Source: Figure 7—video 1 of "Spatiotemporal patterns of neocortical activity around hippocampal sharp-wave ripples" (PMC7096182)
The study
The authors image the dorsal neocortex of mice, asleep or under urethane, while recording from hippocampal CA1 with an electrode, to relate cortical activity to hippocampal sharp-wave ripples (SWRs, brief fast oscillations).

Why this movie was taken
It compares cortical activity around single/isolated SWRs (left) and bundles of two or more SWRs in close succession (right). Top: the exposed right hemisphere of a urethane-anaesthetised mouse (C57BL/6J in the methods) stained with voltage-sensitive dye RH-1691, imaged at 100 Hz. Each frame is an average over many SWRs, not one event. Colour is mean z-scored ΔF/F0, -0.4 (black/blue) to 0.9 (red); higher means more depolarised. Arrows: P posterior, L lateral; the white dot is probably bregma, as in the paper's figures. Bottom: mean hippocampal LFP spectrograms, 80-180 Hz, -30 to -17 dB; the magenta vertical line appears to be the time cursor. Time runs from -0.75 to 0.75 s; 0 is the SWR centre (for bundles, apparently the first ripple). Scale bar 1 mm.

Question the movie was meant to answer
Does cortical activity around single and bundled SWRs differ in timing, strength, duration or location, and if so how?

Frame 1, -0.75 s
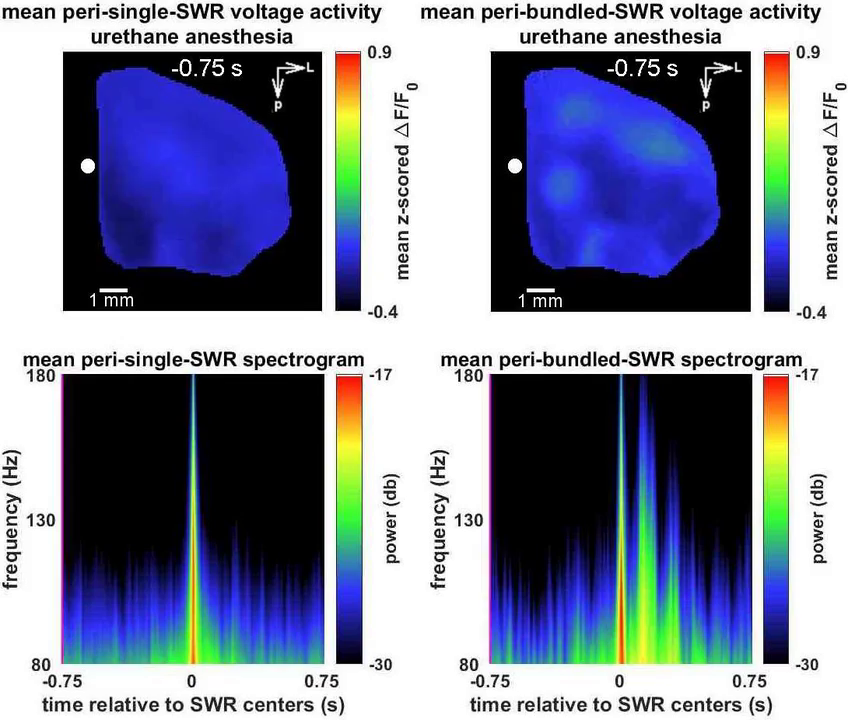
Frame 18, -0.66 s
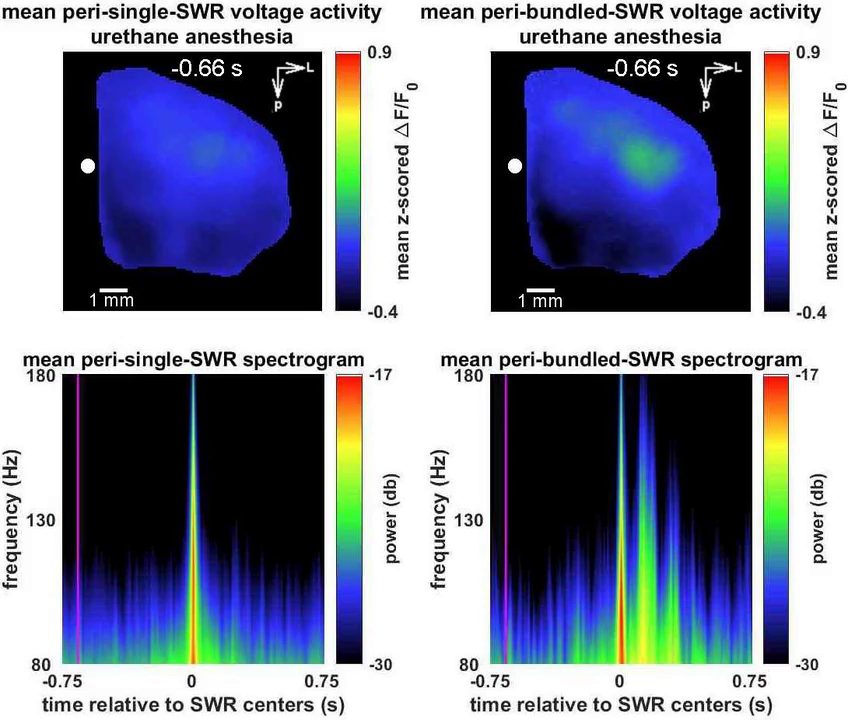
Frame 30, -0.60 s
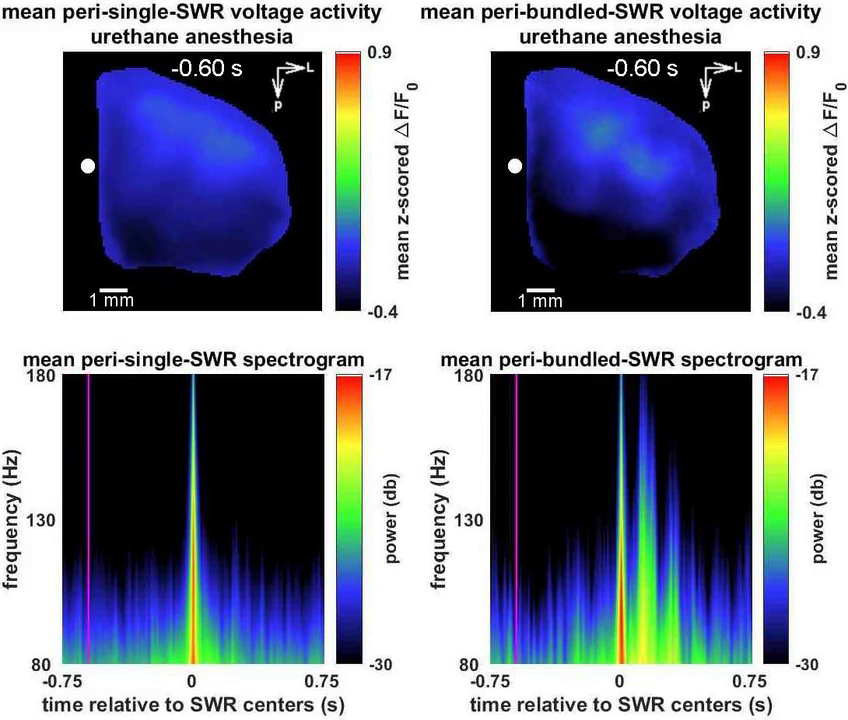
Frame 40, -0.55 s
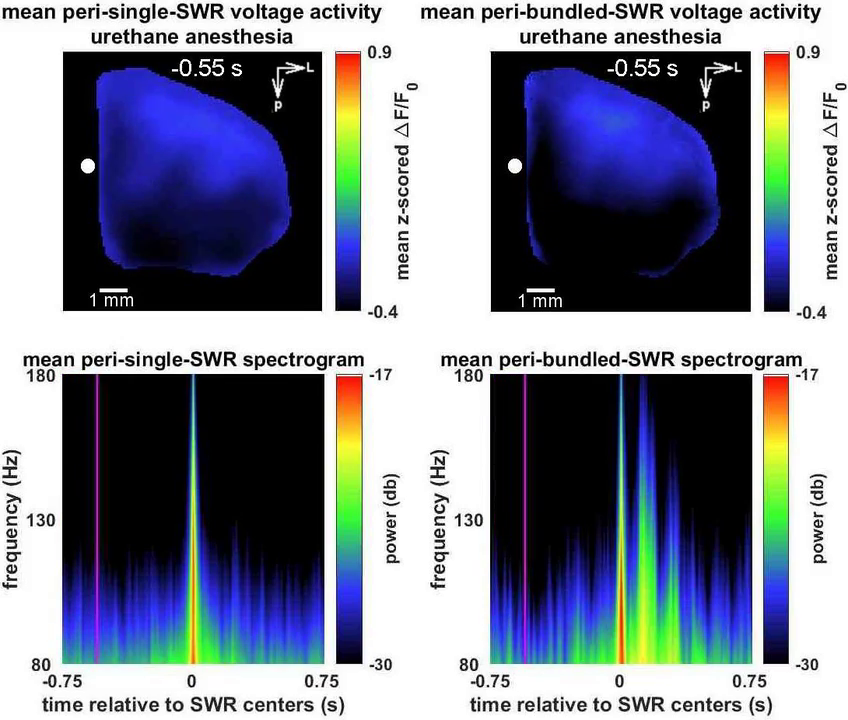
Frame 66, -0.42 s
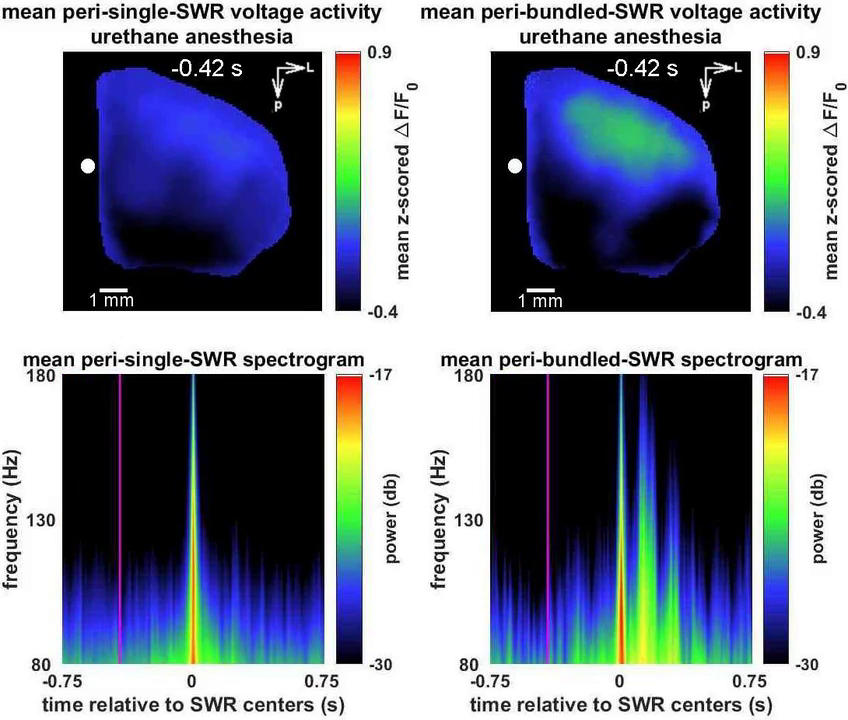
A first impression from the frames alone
One patch behind bregma repeatedly stands out from its neighbours with alternating sign. Seen: much the same site is a relative high at -0.75 s, a compact hole at about -0.24 to -0.11 s, a separate focus at 0.19-0.23 s, a low near 0.33 s, a weak high near 0.49 s and a low again near 0.62 s, positions agreeing to about half a millimetre by eye. After the bundle, the highs and the lows are each about 0.28-0.29 s apart, near 3.5 Hz. The notes treat these as separate events. Singles show a faint low there too around -0.28 to -0.15 s. Inference: this may be a functional module with its own delta-range cycle, partly independent of the posterior up state. A fixed dye, vessel or normalisation pattern, or one dominant animal, could also make a site recur, but a fixed additive offset would not alternate in sign.

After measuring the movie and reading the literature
Probable hindlimb-cortex patch alternates around bundled hippocampal ripples
In one mouse, a millimetre-wide patch of cortex, probably the hindlimb touch area, is quieter than its neighbours before bundled hippocampal ripples and more active just after them, but its apparent 3.5-per-second rhythm is no stronger than chance and the early sequence recurs in only one of two other mice.

First, the limits. The movies hold averages, so shuffled event times, count-matched singles and per-mouse bundle tests could not be run, and no tool calls remained to open Fig 7 supplement 2. Bundles come from what appears to be one mouse.

The first reader saw a spot behind bregma recur with alternating sign in the bundle average. Five of six listed events lie at one site, about 1.9 mm lateral and 0.45 mm behind the bregma dot; the 0.49 s high is off by about 0.6 mm. Local contrast is -0.073 z at -0.15 s, +0.078 at 0.19 s, -0.023 at 0.33 s, +0.040 at 0.47 s and -0.039 at 0.62 s. The start of the hole is clipped by the display floor.

The site behaves as a cortical module. The one spontaneous movie, with a window of the same shape, shows isolated bright and dark discs there and a seed map with a small far-lateral partner, as in a published hindlimb seed map with an HLS2 spot. Hindlimb S1 is therefore inferred. Scale bars disagree between these two movies, so same-mouse identity is likely, not proved.

The private delta clock is not supported. Phase-randomised spontaneous traces look as rhythmic in 32% of draws, 37% of 227 sites fit a sinusoid as well, and after the bundle the patch follows the field mean (r 0.80). None of three other averaged movies shows the later cycles clearly. The filter and SVD steps may add to such wiggles. The bundle count is unknown, so an excess over residue is possible.

The early low-then-high sequence may be locked to ripples, in 2 of 3 brains. In a urethane mouse with a glutamate sensor, the coordinate-matched site follows the bundle trace (r 0.81, 0 of 2,000 surrogates), though its focus lies about 0.4 mm anterior and a passing wave could explain it. The sleeping mouse fits weakly with bundles (r 0.29, P 0.17) and not with singles (r -0.15). Singles in the main movie share it marginally in chosen windows (P 0.05-0.08) and not overall (r 0.23, P 0.22), and their low comes earlier. I put locking at even odds. That limb cortex joins the slow wave late is a suggestion, untested.

Fig 7E plots these frames, but the parts I read do not discuss the patch. The timing map omits a somatosensory area that probably includes limb S1. Spontaneous limb motifs are well known. What is left as new is a modest, testable time course around ripples.

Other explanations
1. A private 3.5 Hz oscillator locked to bundles (10%). For: R2 0.83 at 3.6 Hz; the patch has the highest 2.5-4.5 Hz share of 7 sites (0.44) and a 2.6 Hz spontaneous peak. Against: 32% of surrogates match; 37% of 227 grid sites have equal or better R2, 19% equal or larger amplitude, 9% both (many sit at the 2.5 Hz search limit); contrast follows the field mean at r 0.80 after 0.15 s; singles lack the 0.49 s high.
2. Residue alone at a real module, nothing locked to ripples (40%). For: amplitudes fit few events; locking is 2 of 3 brains and marginal in singles. Against: the iGluSnFR urethane match.
3. SVD denoising and the 0.1-6 Hz filter make fixed shapes wiggle (about 15% as a contributor). Not tested; would not align two mice.
4. A passing wave rather than a local module (20% for the ripple sequence). For: the moving high in the iGluSnFR urethane movie. Against: isolated discs in the spontaneous movie. Not tested by flow analysis.
5. Fixed dye, vessel or normalisation pattern (3%). Against: sign reversal; contrast-global r is -0.57 around the ripple and +0.80 later.
6. One dominant animal: the main movie appears to be one mouse, so group behaviour of bundles is untested.

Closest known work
Nearest: PMC5174115 (opened; review, 2016): regional slow-wave structure and an HLS1 seed map from spontaneous VSD activity with a distant HLS2 spot. Same: compact module with a lateral partner. Left as new: its average time course around ripples.
PMC7026117 (opened): spontaneous VSD motifs matching hindlimb, forelimb and whisker responses under isoflurane and in waking; no ripples.
PMC7096182 (source, opened): ripple-centred maps, medial-to-lateral order, longer activity with bundles; patch plotted, not described in the parts read.
PMC9876570 (opened in part): awake ripples; FLS1 traces, no hindlimb patch in the passages found.
PMC3928052: cited by PMC5174115; not opened, not returned by my search.

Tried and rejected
Local 3.5 Hz clock: unsupported by surrogate and grid tests. Independence from the wider up state: contradicted after the bundle (r 0.80), but r is -0.57 from -0.1 to 0.3 s and 0.18 overall, so it is not excluded around the ripple. Static pattern: rejected by sign reversal. The first iGluSnFR comparison used a wrong bregma position and is discarded; its result (no match) would have gone against the reading. A check uses corrected positions, with the dot taken from a check's component list and 23 px/mm (scale bars measured 47 and 51 full-resolution px, so up to about 10% error). Surrogates rest on 20 s of compressed spontaneous data with floor clipping at the patch in 11% of samples, so P values are approximate, and no correction was made for several windows and movies.

